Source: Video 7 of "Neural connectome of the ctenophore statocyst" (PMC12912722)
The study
The authors map the cells and synapses of the aboral organ, the gravity sensor of the ctenophore Mnemiopsis leidyi, by volume electron microscopy, and film its balancer cilia at high speed in live larvae.

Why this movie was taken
It is one of a set comparing balancer cilia on two sides of the organ, seen in the sagittal or the tentacular plane (here tentacular: Q1 with Q4, or Q2 with Q3). A 5-day-old untreated cydippid larva is gently held under a coverslip, aboral organ up, in a microscope turned so the stage is vertical. Left panel: label-free DIC, 40x, 850 nm strobe light. The statolith, made of lithocytes, sits on balancer cilia inside a cavity enclosed by dome cilia. Arrowheads should mark the balancer cilia analysed (as in the matching figure). Right panel: kymograph covering both sides, time running downward (arrow 2 s); by the caption, a white line marks the current time. Recorded at 100 frames per second, played at 30 (0.3x); no running clock. Scale bar 50 µm.

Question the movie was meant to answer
How does the beating of the balancer cilia on the two sides behave over time, and how does its timing compare between sides?

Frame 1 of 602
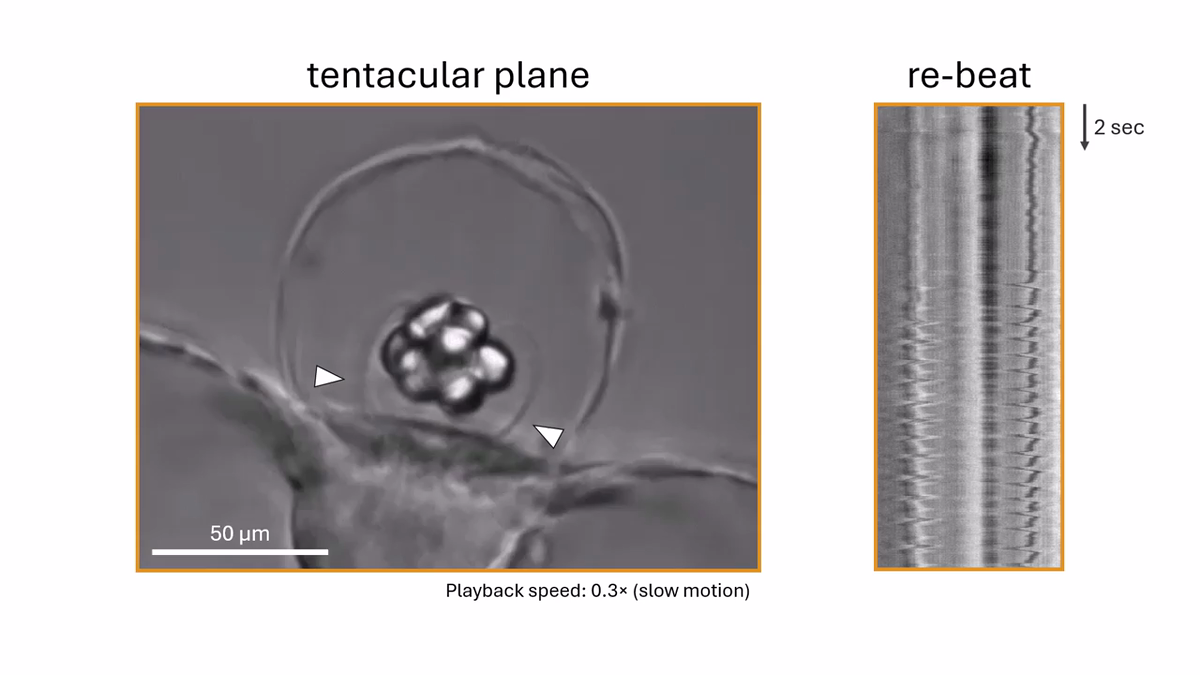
This is the ctenophore's gravity sensor. Lithocytes, cells each carrying a dense mineral concretion, are clumped into a statolith that rests on four groups of balancer cilia, one per quadrant, rooted in the aboral organ's epithelial floor. Dome cilia enclose the cavity around them. From other work, the lithocytes deflect the balancer cilia according to orientation [PMC8228598], and beating waves born in the balancers travel along ciliated grooves to the comb plates [PMC3877318], each balancer serving a pair of comb rows [PMC4021642], so differences between quadrants can steer the animal. The comparison asks whether balancers in different quadrants stop, restart and beat together, possibly under shared nerve-net control.

Here the lithocyte cluster sits intact above the floor, and faint curved balancer cilia rise on both of its flanks near the arrowheads. A still image cannot show beating, but the kymograph, already displaying the whole recording, places the start in a largely quiet period: one side's trace is nearly straight, while the other wavers slightly. Its later rows show repeated sharp deflections, which start on one side before the other, in keeping with the "re-beat" label. The organ is therefore probably near rest now, not yet pacing vigorously; what drives the restart is not visible.

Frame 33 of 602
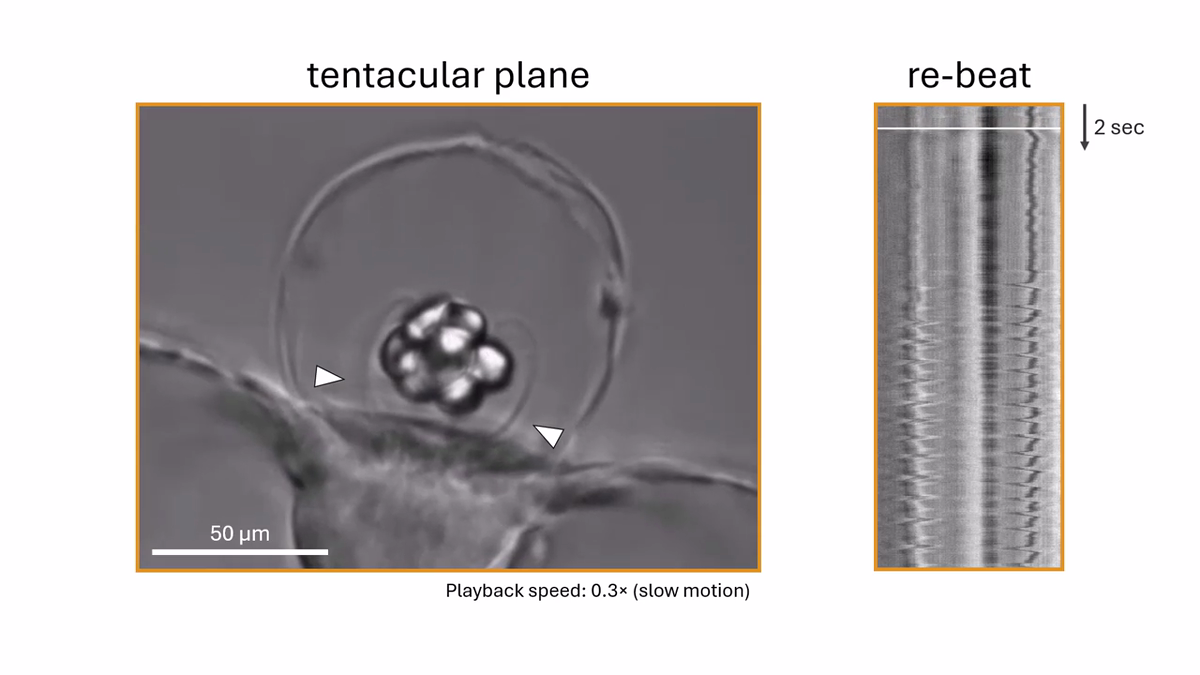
The balancer cilia on both sides remain in their quiet phase, with no full beat over these 32 frames. The arched cilia beside the statolith hold nearly the same curve throughout. The side whose kymograph trace wavers shifts by about 1 µm at most, far less than a beat. The lithocyte cluster stays within about 0.7 µm of its starting place relative to the floor and does not tilt.

The body surface on both flanks of the organ sinks by about 1 to 1.5 µm, mostly around frames 25 to 31, while the floor of the organ hardly moves. The larva's body wall is therefore not quite still, probably through a muscle contraction or a shift of the animal under the coverslip, yet the balancers do not respond with a stroke.

Holding a steady bend without beating suggests the cilia are paused rather than collapsed. Their motors are probably held below the threshold for rhythmic beating, perhaps by signals from the nerve net, but the frames cannot separate that from an intrinsic pause. The pause's duration is uncertain: this interval is about 0.3 s at 100 frames per second, but about 1 s by the kymograph's arrow.

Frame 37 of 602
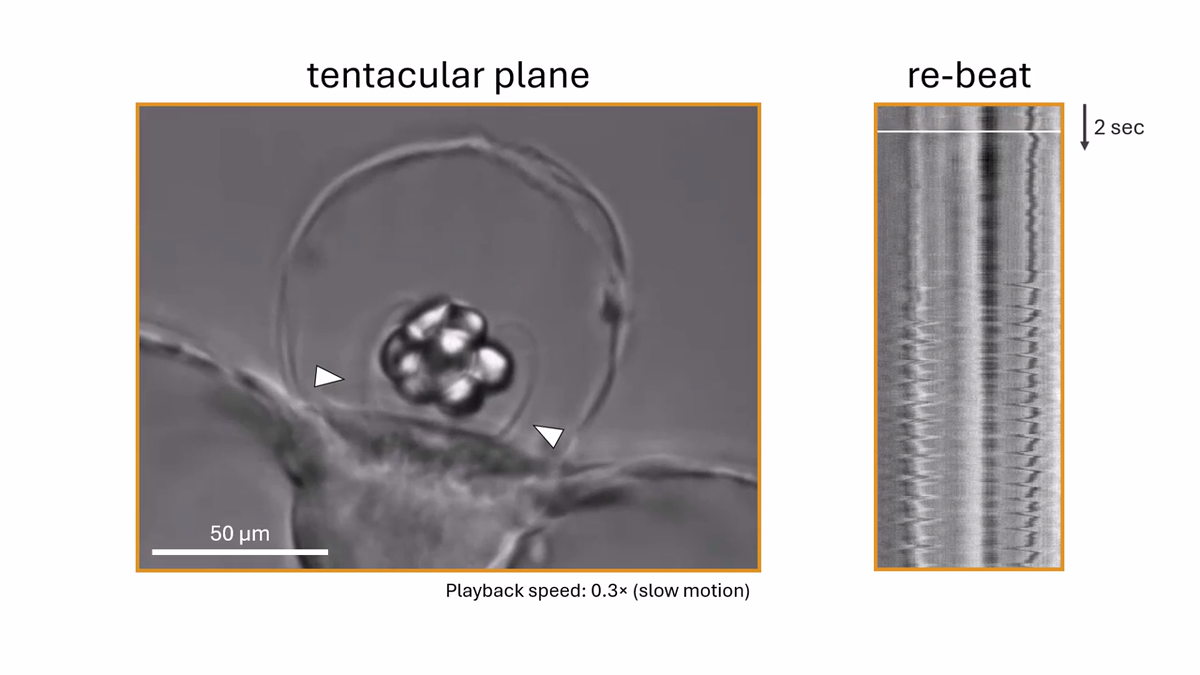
The larva's body wall now begins to lift on both flanks of the aboral organ, while the balancers stay paused. Between frames 35 and 37 the surface on each side rises by about 1.3 to 1.5 µm, and the dome is carried slightly with it. The floor of the organ moves only a few tenths of a µm. This is probably the start of a body-wall contraction, though a shift of the held animal would look similar. The cilium near the lower arrowhead keeps its arch, with no stroke or recovery, and the opposite one is also without a beat. The lithocyte cluster moves by less than about 0.5 µm.

Four frames at 100 per second is only about 0.04 s, too short to tell whether the pause is imposed by the nerve net or arises within the balancer cells. The timescale conflict may have a simple source: by its arrow, the whole kymograph spans about 20 s, which matches the slowed playback of 602 frames, whereas the recording itself would last about 6 s. The arrow is possibly in playback time.

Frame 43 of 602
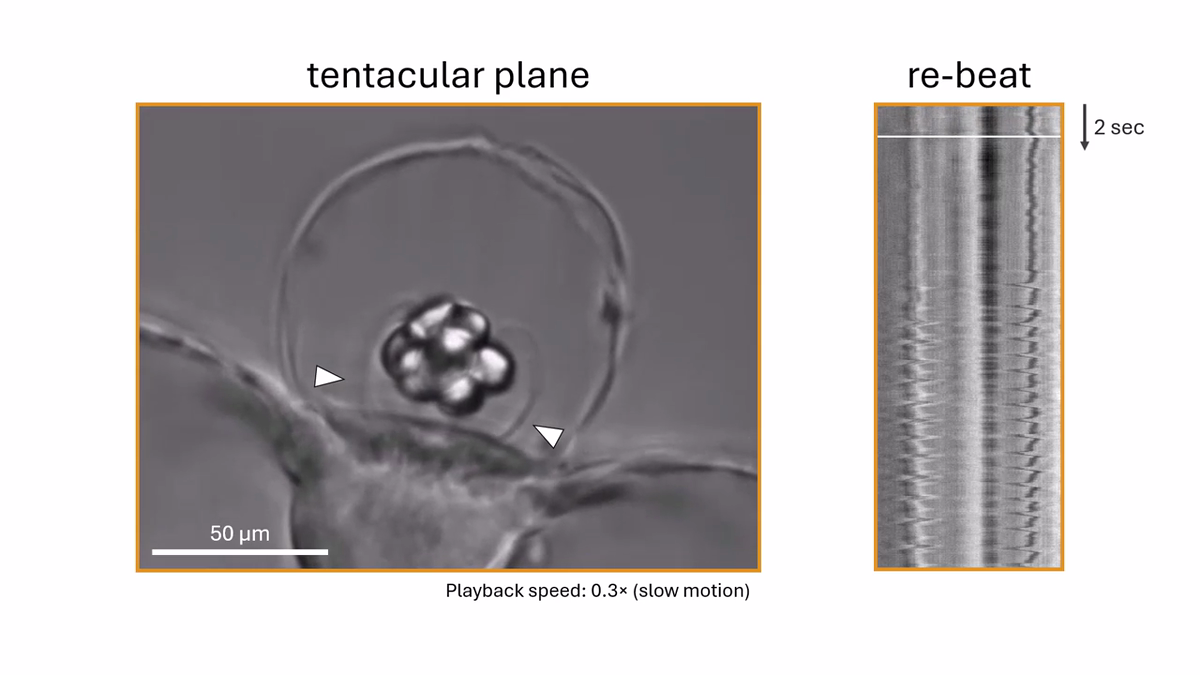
The body wall completes a quick lift on both flanks, and the paused balancers are shifted along with it. By frame 43 each flank stands about 3 to 3.5 µm above its level at frame 33, most of the rise coming within about 0.06 s. The floor between them moves by less than 0.5 µm, so the edges of the organ are pulled more than its middle. A body-wall muscle contraction is the likeliest cause, but no muscle activity is reported here.

The cilium near the lower arrowhead moves outward by about 1 to 1.5 µm in these six frames without making a stroke, and the lithocyte cluster shifts about 0.7 µm toward that arrowhead relative to the floor. The outward bend is therefore best read as passive displacement by the moving tissue and fluid. It is also a small natural test of the arrest: a modest change in load and bend does not set either balancer group beating.

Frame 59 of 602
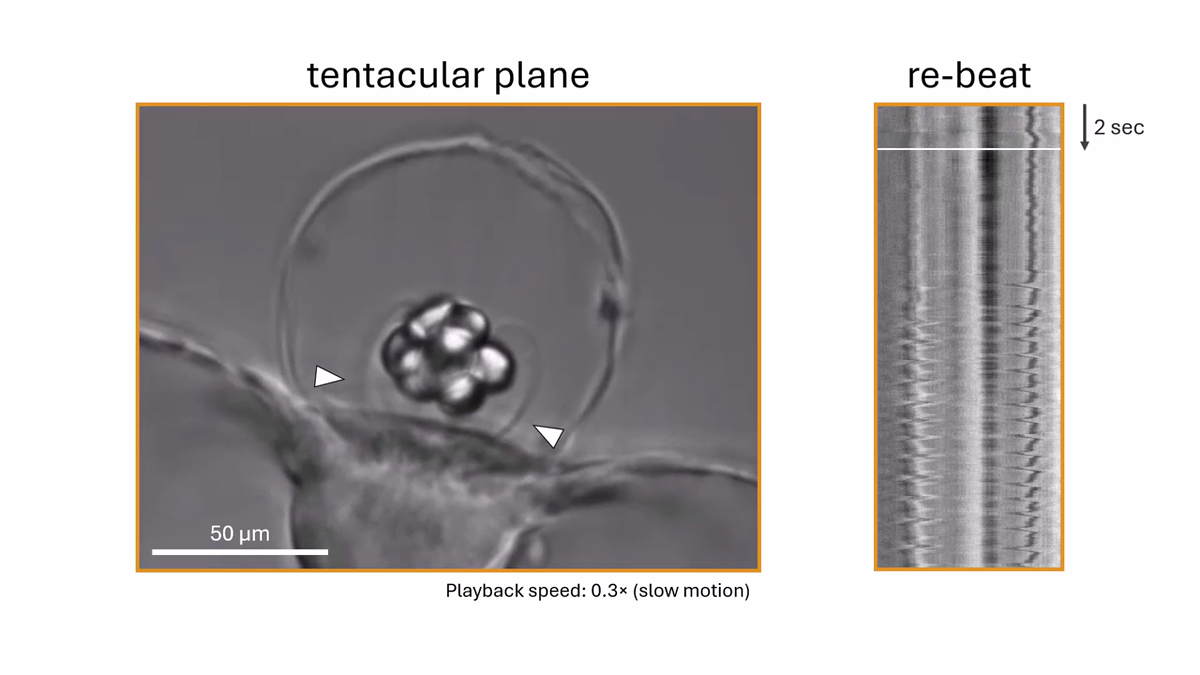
The body wall is now relaxing and the balancers remain paused on both sides. The flanks have sunk back by about 1.1 µm from their peak, roughly a third of the lift, so the return is far slower than the rise, as after a brief contraction. The cilium near the lower arrowhead reaches its most outward position around frame 48 and then drifts back inward by nearly 1 µm, following the tissue. The opposite cilium holds its faint curve. This link to the moving body wall makes passive flexing the better reading of this waver in the kymograph trace. The lithocyte cluster shifts by only a few tenths of a µm and shows no tilt.

The length of the pause now says something about the pacemaker. Once beating restarts, the kymograph's strokes come roughly every 21 frames on one side and 26 on the other, so these 59 quiet frames cover more than two beat intervals. This is a real arrest rather than the gap between two beats, though its cause, neural or intrinsic, remains unseen.

The time line now reaches the tip of the 2 s arrow: 59 frames take about 2 s in playback but 0.6 s at 100 frames per second, which supports the earlier guess that the arrow is in playback time.

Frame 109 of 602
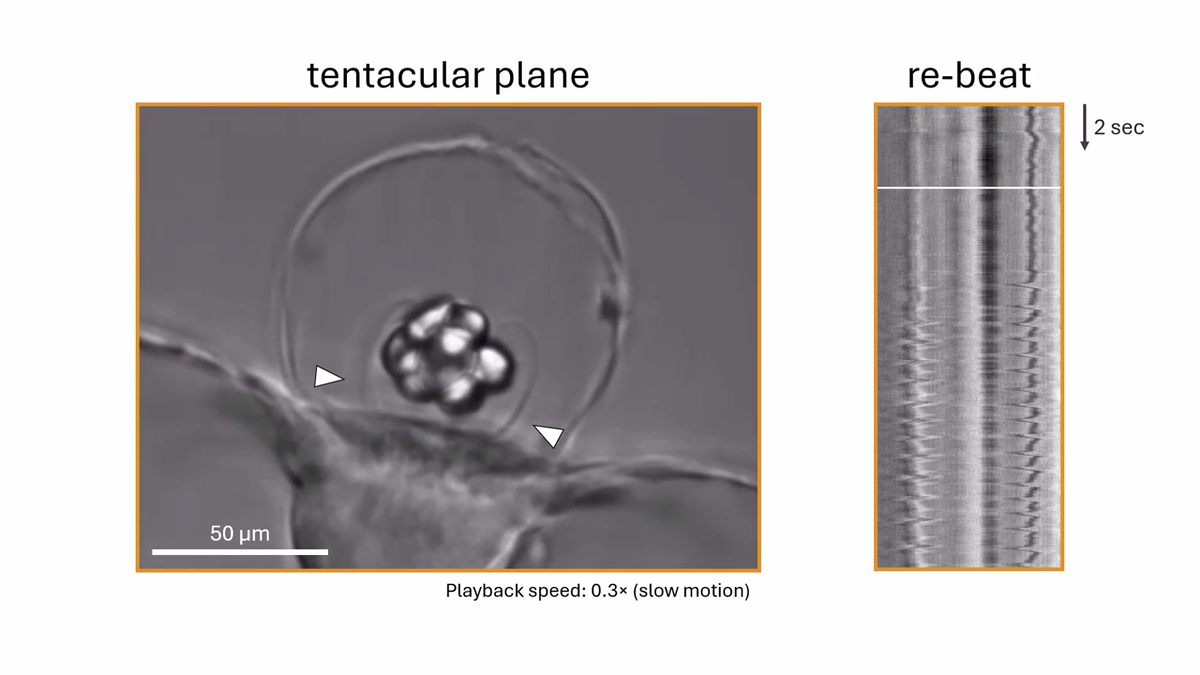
The balancer cilia on both sides stay arrested for another 50 frames (0.5 s at the stated recording rate), about two beat intervals at the later rhythms. The cilium near the lower arrowhead holds its arch beside the statolith, and the fainter one opposite also keeps its curve. Neither makes a stroke, and the kymograph shows no sharp deflection. The lithocyte cluster moves by less than 0.5 µm, so a changing load is not visibly prolonging the pause.

The body wall continues its slow return, sinking by another 1.1 to 1.2 µm on each flank, close to where it stood at the start. The largest outward shift of the lower-arrowhead cilium has gone with it, leaving only small zigzags in its trace. The arrest thus outlasts the whole movement of the body wall, and activity is not building gradually. That fits a held arrest, perhaps maintained by nerve-net input, although an intrinsic pause in the balancer cells would look the same here.

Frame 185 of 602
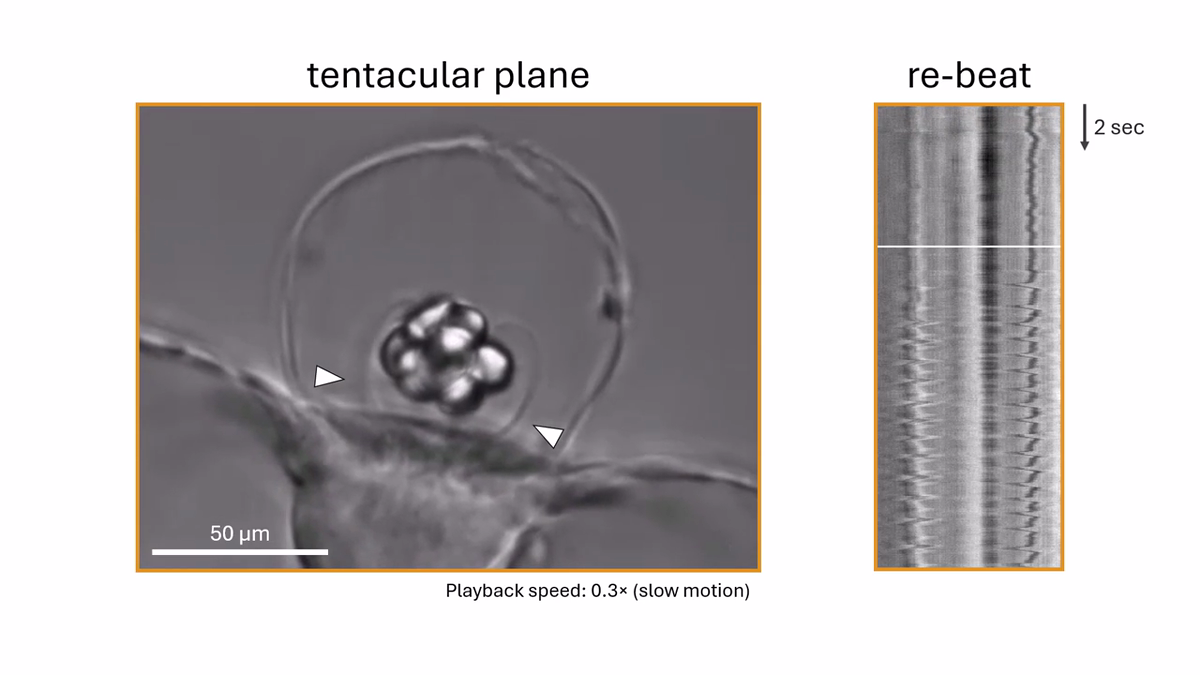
The balancer cilia stay arrested on both sides for another 76 frames (0.76 s at the stated recording rate), about three beat intervals at the later rhythms. Both arched cilia keep their curves beside a lithocyte cluster that moves by no more than a few tenths of a µm. The trace of the cilium near the lower arrowhead still shows small zigzags within about 1.5 µm. Their size is similar to that at the start of the movie and does not grow, so they offer no sign of a gradual build-up toward beating. The body wall has settled, which leaves weak motor activity or passive jostling in the fluid as explanations.

The opposite trace stays nearly straight. Either the two balancer groups differ slightly in residual activity, or the clearer view of one cilium makes its jitter easier to see. A shared inhibition, perhaps neural, could hold both groups, but separate intrinsic pauses remain possible.

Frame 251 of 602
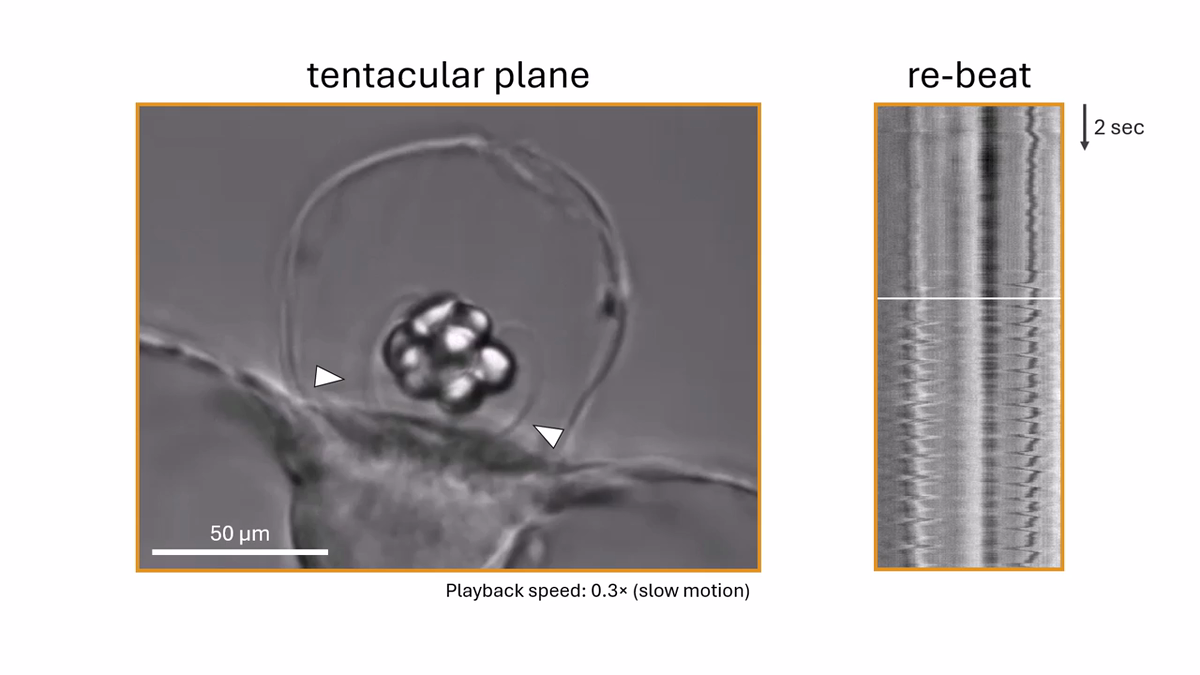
The long arrest ends in this interval: the balancer cilia near the lower arrowhead make their first full beat. From about frame 231 the lower arch snaps inward under the statolith by 6 µm or more within about two frames (0.02 s at the stated recording rate). It swings back past its resting place by frame 238, overshoots outward by about 2 µm, then eases back toward its resting bend. The stroke is therefore a fast inward flick with a slower return. The opposite side shows only a slight deflection about three frames later.

The abrupt onset favours a release from arrest over a gradual build-up. The near-coincident weak response opposite would fit a shared neural signal reaching both groups, but passive coupling through the statolith or fluid could also produce it. The lithocyte cluster shows no unusual movement or tilt before the stroke that would suggest a load change triggered the restart. Over and after it, the cluster creeps about 1 µm toward the lower arrowhead relative to the floor, so the resting load may have changed slightly once beating began.

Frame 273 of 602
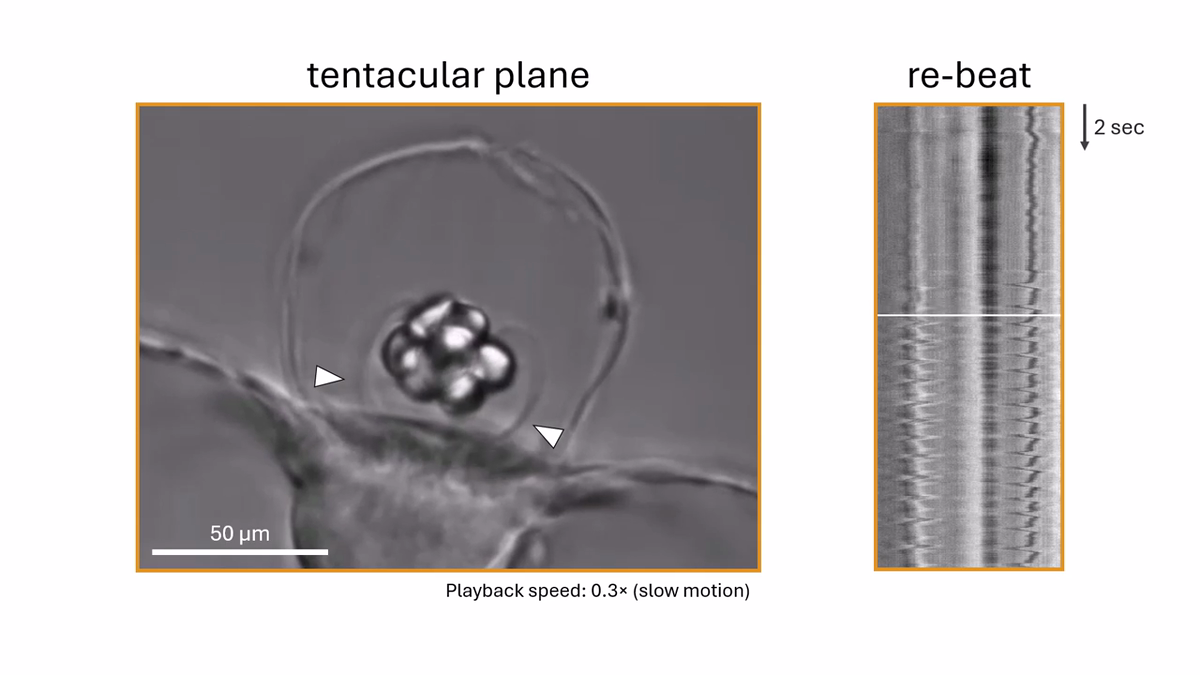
The balancer cilia near the lower arrowhead make a second stroke, so the restart is becoming a rhythm rather than a single twitch. Around frame 262 the lower arch appears briefly drawn closer to the statolith and the floor, and by frame 266 it is back near its resting curve. The kymograph places a sharp deflection on this side at about the same time, roughly 30 frames after the first (0.3 s at the stated recording rate, or about 3 beats per second). Most of each cycle is spent holding the bend, with a short stroke between, consistent with a pacemaker that fires intermittently.

The opposite balancers still show no clear full stroke, and their strong deflections begin just below the time line. One side therefore reaches full beating about a cycle or two earlier. A shared release with different thresholds could explain that lag, as could separate restarts. The lithocyte cluster barely moves during the stroke, which makes coupling through the statolith less likely, though small forces or fluid coupling remain possible.

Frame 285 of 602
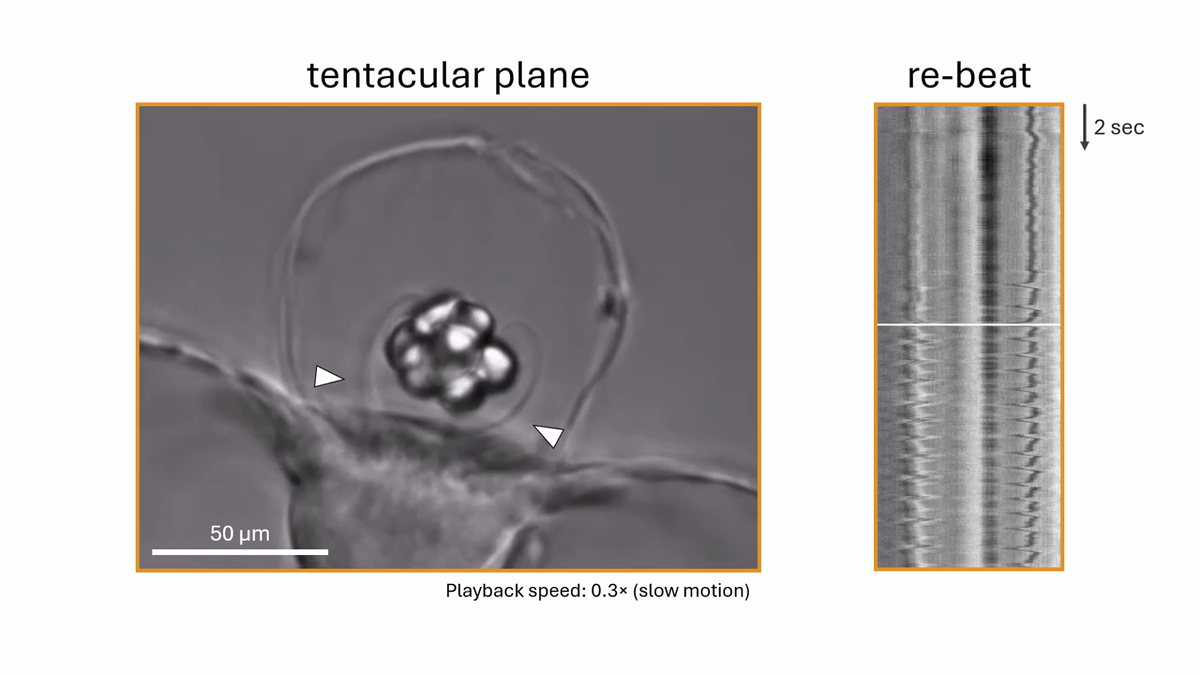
The balancers opposite the lower arrowhead make their first strong stroke, so the second side joins the rhythm. Their arch starts inward around frame 280, lies roughly 4 µm closer to the statolith by frame 283, and is already returning at frame 285. Near the lower arrowhead the cilium creeps slowly inward after about frame 275 and then flicks under the statolith at frames 283 to 285, its third stroke, about 22 frames after the second. The two groups therefore beat almost together in this cycle, although the opposite one starts strong beating about 50 frames (0.5 s at the stated recording rate) after the other.

The lithocyte cluster shifts by about 1 to 1.5 µm away from the opposite balancers in the same few frames, as if pushed by them. A stroke can thus move the shared load, which keeps mechanical coupling between the sides possible. Shared neural input would also explain the coincidence, and one matched beat cannot tell them apart.

